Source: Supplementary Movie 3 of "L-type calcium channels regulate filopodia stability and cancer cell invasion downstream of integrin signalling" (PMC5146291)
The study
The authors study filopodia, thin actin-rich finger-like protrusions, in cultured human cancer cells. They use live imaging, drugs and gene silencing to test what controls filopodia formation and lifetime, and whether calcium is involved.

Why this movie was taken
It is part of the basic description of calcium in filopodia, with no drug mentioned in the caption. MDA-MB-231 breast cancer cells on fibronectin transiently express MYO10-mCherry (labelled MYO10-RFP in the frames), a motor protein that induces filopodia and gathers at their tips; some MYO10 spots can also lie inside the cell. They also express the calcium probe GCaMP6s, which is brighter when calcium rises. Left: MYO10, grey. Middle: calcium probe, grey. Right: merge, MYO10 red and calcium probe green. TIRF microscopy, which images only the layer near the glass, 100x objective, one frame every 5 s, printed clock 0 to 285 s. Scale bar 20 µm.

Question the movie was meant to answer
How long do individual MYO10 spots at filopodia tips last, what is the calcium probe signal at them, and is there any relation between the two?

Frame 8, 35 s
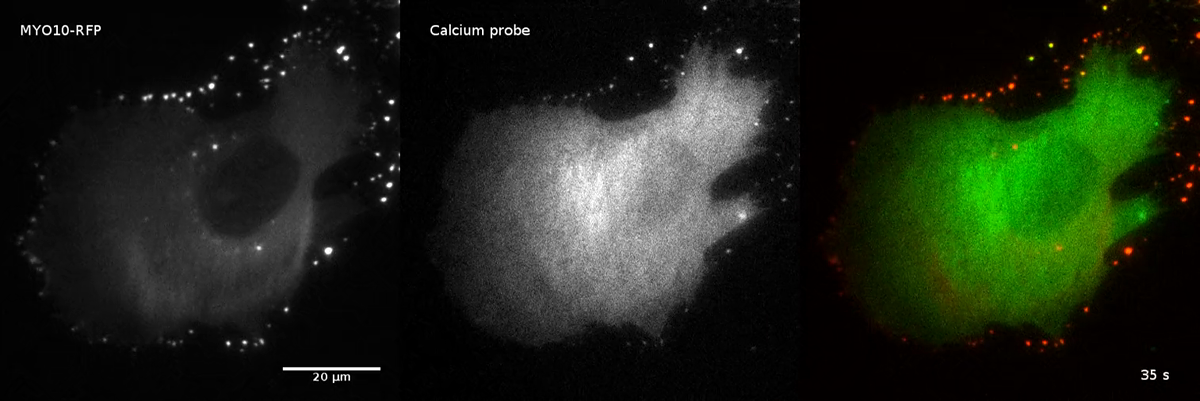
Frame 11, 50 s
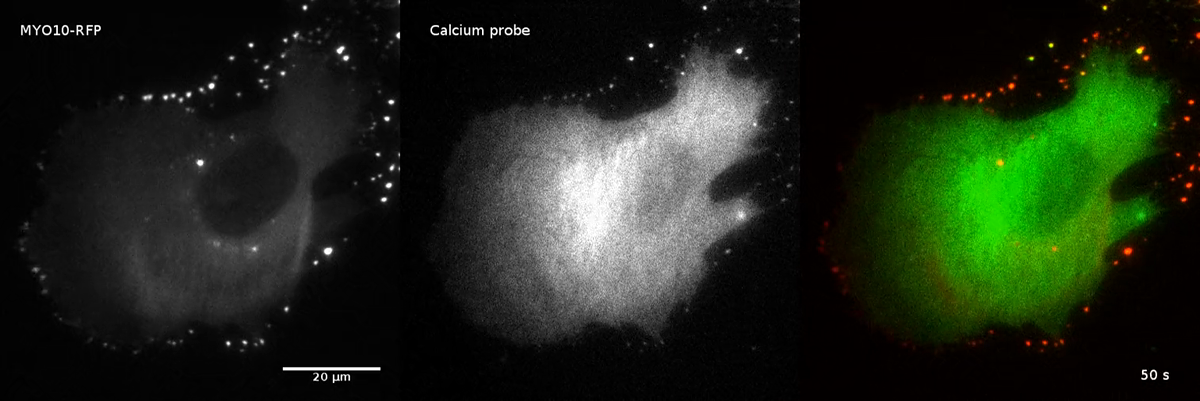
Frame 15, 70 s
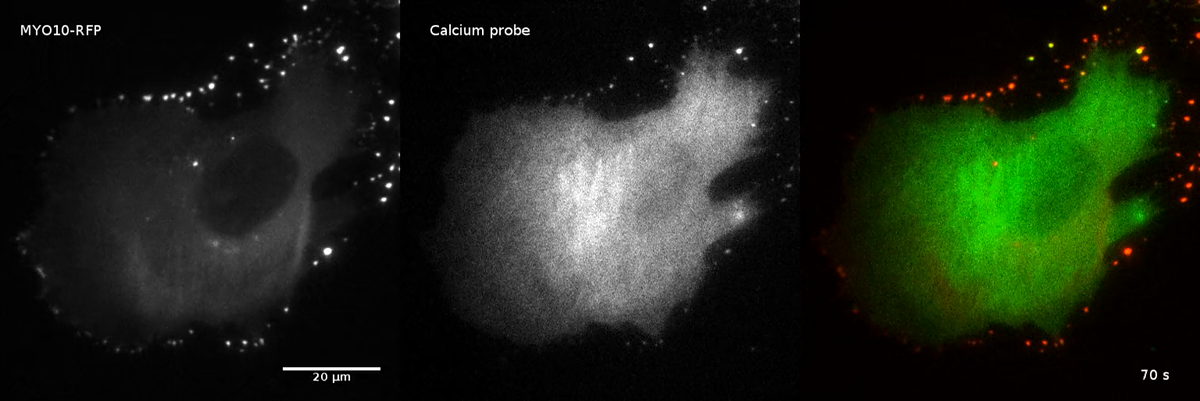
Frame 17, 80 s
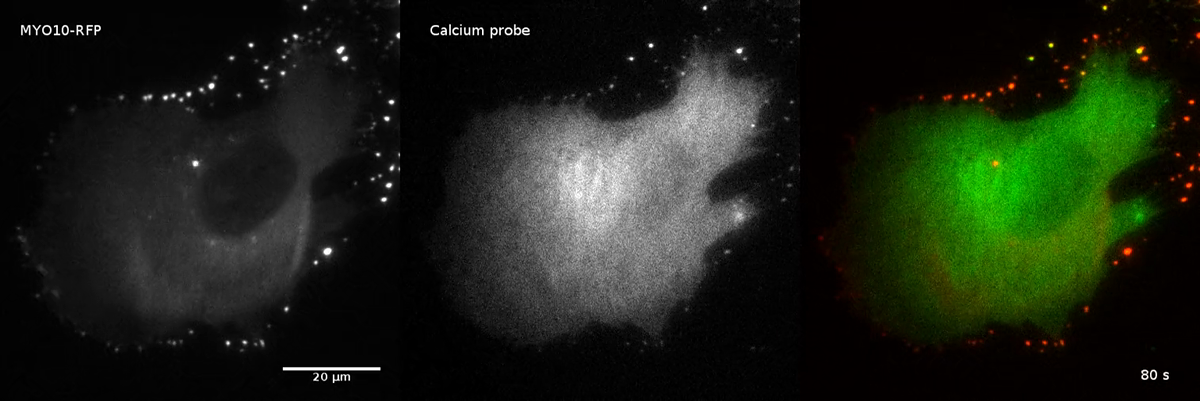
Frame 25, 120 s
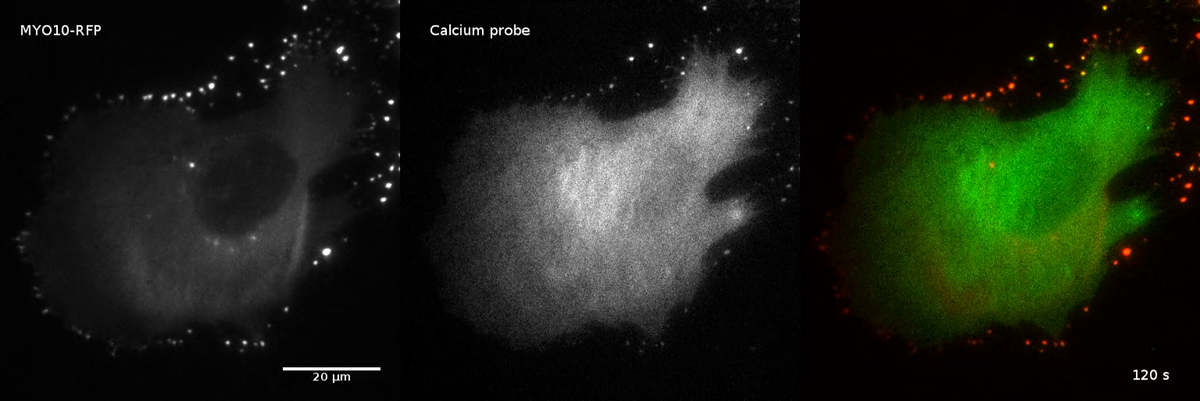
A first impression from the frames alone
A joined tip gains about five-fold probe signal over two minutes and holds it, with MYO10 nearly steady. Seen: two probe-weak tips join at 30 s. The notes' measurements give the joined tip about twice its starting probe signal by 80 s, three times by 120 s and five times by about 155 s, then a plateau to 285 s. MYO10 is nearly steady from 35 s and cytoplasmic GCaMP6s is falling overall, so neither MYO10 amount nor the cell-wide level explains the gain. Inference: most of the gain falls in the same period as the withdrawal of the nearby small protrusion, so an anchored tip under growing tension could open mechanosensitive or voltage-gated channels. Joining could also pool channels or membrane, or the tip could simply gather probe or flatten onto the glass. A slow switch from low to high state in one tip is not predicted by the background.

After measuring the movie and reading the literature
One filopodium tip slowly brightens with calcium probe
One still filopodium tip became roughly four times brighter in the calcium probe over about 100 seconds and stayed bright while its MYO10 and the rest of the cell did not rise; the joining of two spots just before is probably not the cause, and whether the brightening is calcium itself was not tested.

What cannot be settled comes first: no calcium-insensitive marker, calcium removal or channel block was imaged on this tip, so that its brightening is calcium, and what starts it, are untested.

What is seen is solid. Two MYO10 spots become one at 30 s. The probe stays near its start until about 60 s, climbs to about 160 s and holds to the end. The gain is 3.6- to 5-fold for the tip, depending on aperture, and 3- to 6-fold for a box over the pair. MYO10 falls by 13-14%, the spot neither widens nor moves, and the cell's probe drops by a fifth. Most neighbours are flat, one rises about 1.3-fold. Drift and saturation do not explain it.

It is rare but not alone. Here 1 of 61 long outside tracks passes the test (doubling, over 800 units, MYO10 steady), as does 1 of 76 in the DMSO movie; at a looser threshold of 200 units the counts are 9 and 6. A tip 1.6 µm away, cut by the panel edge, also rises with steady MYO10 in frames 8-33. The DMSO tip brightens about five-fold together with its shaft, then falls to about half its peak. Blocker movies give 0 of 7 tracks each, which says nothing about channels.

Joining looks dispensable. Neither of two other joins seen by eye brings a comparable gain, nor does any of 21 automatic candidates, though six show smaller doublings and the detector missed this very join. The DMSO tip shows no clear join. Withdrawal of the small protrusion overlaps the rise, but begins before it, and the tips tied to it do not gain comparably.

I put a local calcium rise at about 55%, supported by the reversal and by the paper's plain-GFP and Fluo-4 averages. Thickening, glass contact or probe gathering keep about 25%; a leaky, severed tip is one possible cause within the calcium reading.

The source reports stable tips with more calcium than transient ones, as averages only. Autonomous filopodial calcium entry is known in growth cones, and local force-linked flickers in other cells. What is left as new is the minutes-long course in single cancer-cell tips, from three tips in two cells. Next: a calcium-insensitive cytosolic marker in the same tip, a wider field, and calcium removal during the plateau.

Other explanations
1. Joining as trigger. Two other joins seen by eye in this movie bring no such gain (388,185: 951 to about 1180; 339,50: 5446 to about 5700). An automatic search found 21 candidate joins (8 here, including 339,50 again; 13 DMSO; some double-counted): 0 of 21 more than double by over 800 units. Limits: it missed this very join and 388,185, so it undercounts. Counter-evidence: 6 of 21 more than double by smaller amounts, 3 of them with MYO10 within 1.5-fold. The DMSO tip shows no second spot within 14 px in sampled frames except faint shaft or distant detections; the edge tip shows no join, but its surroundings are out of frame. About 7%.
2. Tension from the withdrawing protrusion. For: edge on one line retreats 35 px (f1), 30 (f7), 22 (f25), 19 (f37), overlapping the rise. Against: withdrawal starts before the gain; two tips joined to it by shafts show no such gain, though 383,199 rises about 1.3-fold. Force not measured. About 8%.
3. Thickness, glass contact or probe gathering without calcium. Against: steady widths, position, MYO10; no reference probe to decide. About 25%.
4. Severed or leaky tip: a cause within the calcium reading. For: immobile, uncoupled from the cell, no clear shaft seen. Against: the DMSO tip reverses. About 20%.
5. MYO10 bleed-through. Cannot give the gain, as MYO10 falls; may add to the start signal. Amlodipine ratios are near 0, under unknown display scaling.
6. Focus, drift, rescaling: unlikely, as most neighbours are flat.
7. A cell or object beyond the panel edge touching both tips. Not testable. About 10%.
Shares are judgements and overlap.

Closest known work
Nearest outside the source, opened (passages): PMC3907062, Xenopus growth cones: filopodial calcium entries independent of growth-cone transients, STIM1/TRPC1-dependent. Same: autonomous filopodial calcium. Differs: fast, periodic, neuronal, membrane-tethered GCaMP3.
Source PMC5146291 (passages, Fig. 4, Supp. Fig. 6): same cells and probe; stable tips have more calcium. Differs: averages by lifetime class.
PMC6685976 (passages): local Piezo1 calcium flickers near force-bearing adhesions, TIRF. Differs: flickers, not a minutes-long tip signal.
PMC6689027 (opened, calcium search no match; abstract read): force-dependent MYO10 filopodia; no calcium found.
PMC9950420, PMC11473597: search openings only, migrasomes, relevant to the severed-tip rival.
Left as new: a minutes-long gain within single cancer-cell tips, held in one and reversing in another. Seven searches found none, which is weak evidence.

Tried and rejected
Joining as trigger: 0 of 21 automatic candidates plus 388,185 by eye without a comparable gain, but 6 of 21 have small doublings and the detector misses some joins. Protrusion withdrawal: one line only. MYO10 amount, saturation, drift, halo and cell-wide calcium as the source of the gain. Not counted: tip 282,54 (probe 2-fold, MYO10 1.6-1.8-fold) and 399,154 (MYO10 rises as it enters view). Blocker comparison: 7 tracks each, no power.

